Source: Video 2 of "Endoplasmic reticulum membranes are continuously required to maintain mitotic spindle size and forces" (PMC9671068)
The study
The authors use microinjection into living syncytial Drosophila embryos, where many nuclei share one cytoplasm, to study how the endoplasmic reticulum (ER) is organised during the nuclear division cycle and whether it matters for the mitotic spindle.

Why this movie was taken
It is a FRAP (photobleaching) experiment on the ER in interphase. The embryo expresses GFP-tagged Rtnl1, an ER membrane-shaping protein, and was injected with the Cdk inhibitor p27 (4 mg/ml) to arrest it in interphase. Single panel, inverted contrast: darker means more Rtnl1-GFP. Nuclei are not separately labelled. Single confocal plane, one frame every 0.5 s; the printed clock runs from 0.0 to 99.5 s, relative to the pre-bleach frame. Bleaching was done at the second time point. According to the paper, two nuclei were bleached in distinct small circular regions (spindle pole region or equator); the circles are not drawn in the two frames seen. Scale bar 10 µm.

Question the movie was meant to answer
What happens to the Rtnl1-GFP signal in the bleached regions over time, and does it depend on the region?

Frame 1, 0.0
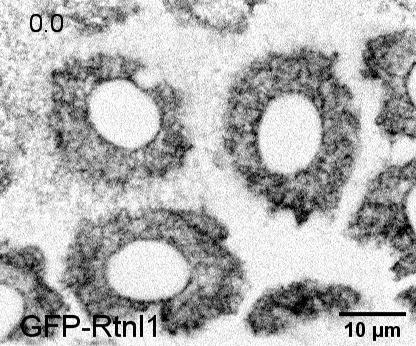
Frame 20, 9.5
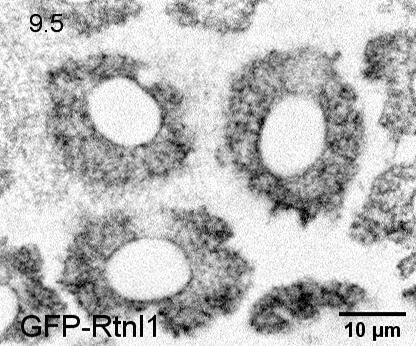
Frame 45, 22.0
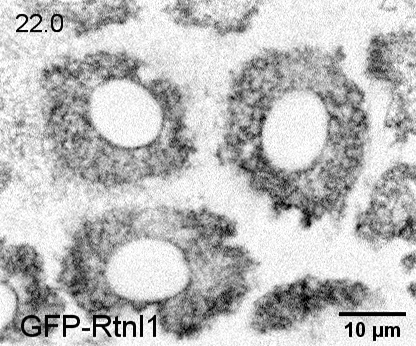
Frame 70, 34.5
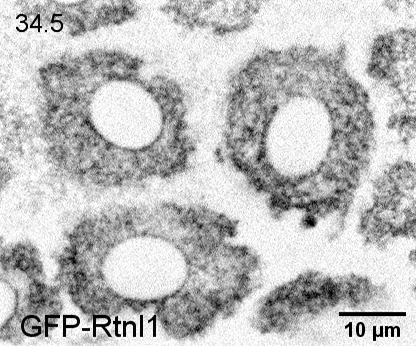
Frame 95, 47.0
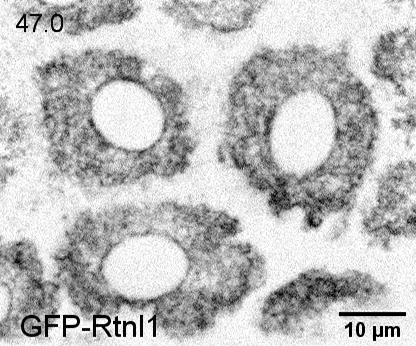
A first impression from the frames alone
A dense Rtnl1 patch persists for 100 s although Rtnl1 exchanges within seconds nearby. Seen: the far end of this territory is the densest part of its collar at 0.0 s and still clearly denser at 99.5 s, while knobs and prongs in it change shape. The other end recovers with a half-time of a few seconds. Known: a freely mobile membrane protein should even out unless membrane density or retention differs. Inference: the patch is a lasting local store of packed or highly curved ER, or a site that retains Rtnl1, perhaps an early sign of pole-like asymmetry despite the Cdk block. Only one end is dense, which is odd for two symmetric poles.

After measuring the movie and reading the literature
A dense ER margin outlasts Rtnl1 mixing
In one of three complete nuclear territories in this movie, one edge of the endoplasmic reticulum stayed about 1.3 to 1.6 times brighter for 100 seconds, longer than a simple excess of mobile protein should last, most likely because that edge holds more membrane in the imaged slice.

In this p27-arrested embryo each nucleus sits in a collar of Rtnl1-GFP-labelled ER. In 1 of 3 complete collars, the right-hand one, the lower margin is denser before the bleach and still is 100 s later. Relative to its side margins it was 1.33-1.37 at the start, 1.59-1.64 at 55 s and 1.41-1.44 at 95 s, with 1.28 in the last frames by a slightly different mask. It also stood out against an unbleached stretch of the top margin. Bleaching, saturation, haze and repeated frames do not explain it.

The tests that would settle the cause, bleaching the patch, a general ER marker, a z-stack and a centrosome label, are absent. The cause is therefore untested.

What can be tested is whether the patch is only a passing excess of mobile protein. Diffusion on the collar shape, with mobility set by recovery of the bleached spot, predicts a fall to 1.09-1.13 by 95 s. The measured contrast is far higher. That favours a lasting source, within a model that treats the collar as a flat, static, connected sheet. Against that simple picture, the contrast rises before it falls, and nuclear outlines grow 17-21% while this nucleus shifts, so the section is not static.

The same test on the other two collars did not repeat the result. The left collar's dense margin fell from 1.30-1.38 to 1.17-1.19, near what mixing predicts; the lower collar's was weak throughout. So lasting dense margins are not a general feature here. Nor is the patch uniquely bright: a nucleus-free, probably grazing territory is as bright or brighter for most of the movie.

Extra membrane in the slice, packed or obliquely cut, is the most likely cause. Selective retention or poor connection would look the same with one label. A pole-like asymmetry is unlikely: no centrosome is marked, the patch is a margin beyond a paling area, and arrested ER stays in interphase form until Cyclin A is added.

The first reader's recovery time also needs correction: about 9-15 s, not a few seconds, matching the paper's 11.4 s.

The paper plots only bleached circles. Fig 2A shows this same field and a second arrested embryo with one-sided dark margins by eye, without comment. I found no report of this in the passages read, but uneven ER density is ordinary, and one margin in one embryo adds little until the patch itself is bleached beside a general ER marker.

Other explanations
1. Selective Rtnl1 retention or highly curved ER (about 0.15). For: lasting contrast; pole mobile fraction 0.81 +/- 0.06 in p27 arrest. Against: most Rtnl1 is mobile; exchange in the patch never measured. One label cannot separate it from more membrane.
2. Poorly connected marginal ER trapping mobile Rtnl1 (about 0.08). For: prongs project into an ER-free gap; contrast would persist. Against: the patch joins the collar broadly. Not excluded.
3. Early pole-like asymmetry escaping the Cdk block (about 0.03). For: lies near the long axis of the nucleus; dense on one end only, 1 of 3 collars. Against: it is a margin beyond a paling region next to the nucleus (patch/inner 1.29 to 1.67); no centrosome label; ER stays in interphase form in published arrests until Cyclin A is added.
4. A passing mobile excess, bleach product, haze or saturation (about 0.04). Against: present at 0.0 s, stands against unbleached margin, far above the model.
Within the best explanation, true packing and a tilted collar cannot be separated: all three holes grow 17-21%, from nuclear swelling or z movement.

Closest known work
Nearest: PMC9671068 (opened), the source: same movie and Rtnl1 turnover in tens of seconds; it does not measure unbleached margins. Left as new: only that one margin in 1 of 3 collars keeps its contrast beyond a mobile-excess model.
PMC6932760 (opened in passages): Rtnl1-GFP spread through the cytoplasm in interphase, gathering at poles with microtubules in mitosis; no lasting one-sided interphase margin in passages read.
PMC4331435 (opened in passages): arrested embryos keep interphase ER until Cyclin A; no marginal patch in passages read.
PMC4554919 (opened in passages): asymmetric ER partition in neuroblasts with astral microtubules; mitotic.
PMC10690056, PMC13405190 (opened in passages): mitotic ER at poles and shaping proteins.
PMC10373298 (abstract only): local Rtn4 density follows membrane curvature, nanoscale.
PMC6742417 (abstract only): reticulon and tubule nanodomains.

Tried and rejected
Texture persistence: unmasked crops gave 0.75-0.80 (patch, prong) vs 0.48-0.52 (sides) at 10 s lag, but include the territory edge; the masked version returned no value at the patch. Not used.
Equator spot fit (85 s) rejected: nearly linear curve, moving spot, wrong reference nucleus.
Brightest-disc tracking rises from 1.68 to 1.92 but follows the maximum, so is biased upward.
V1 ratios (uneven signal in 5 of 13-14 Rtnl1 and 5-8 of 10-13 KDEL nuclei) include embryo-edge nuclei with extreme values; only the presence of unevenness is used.
First sector profiles of the lower nucleus partly include the printed label.
My first reading that dense lasting margins are common in this field was narrowed: the test on the other two collars did not bear it out.

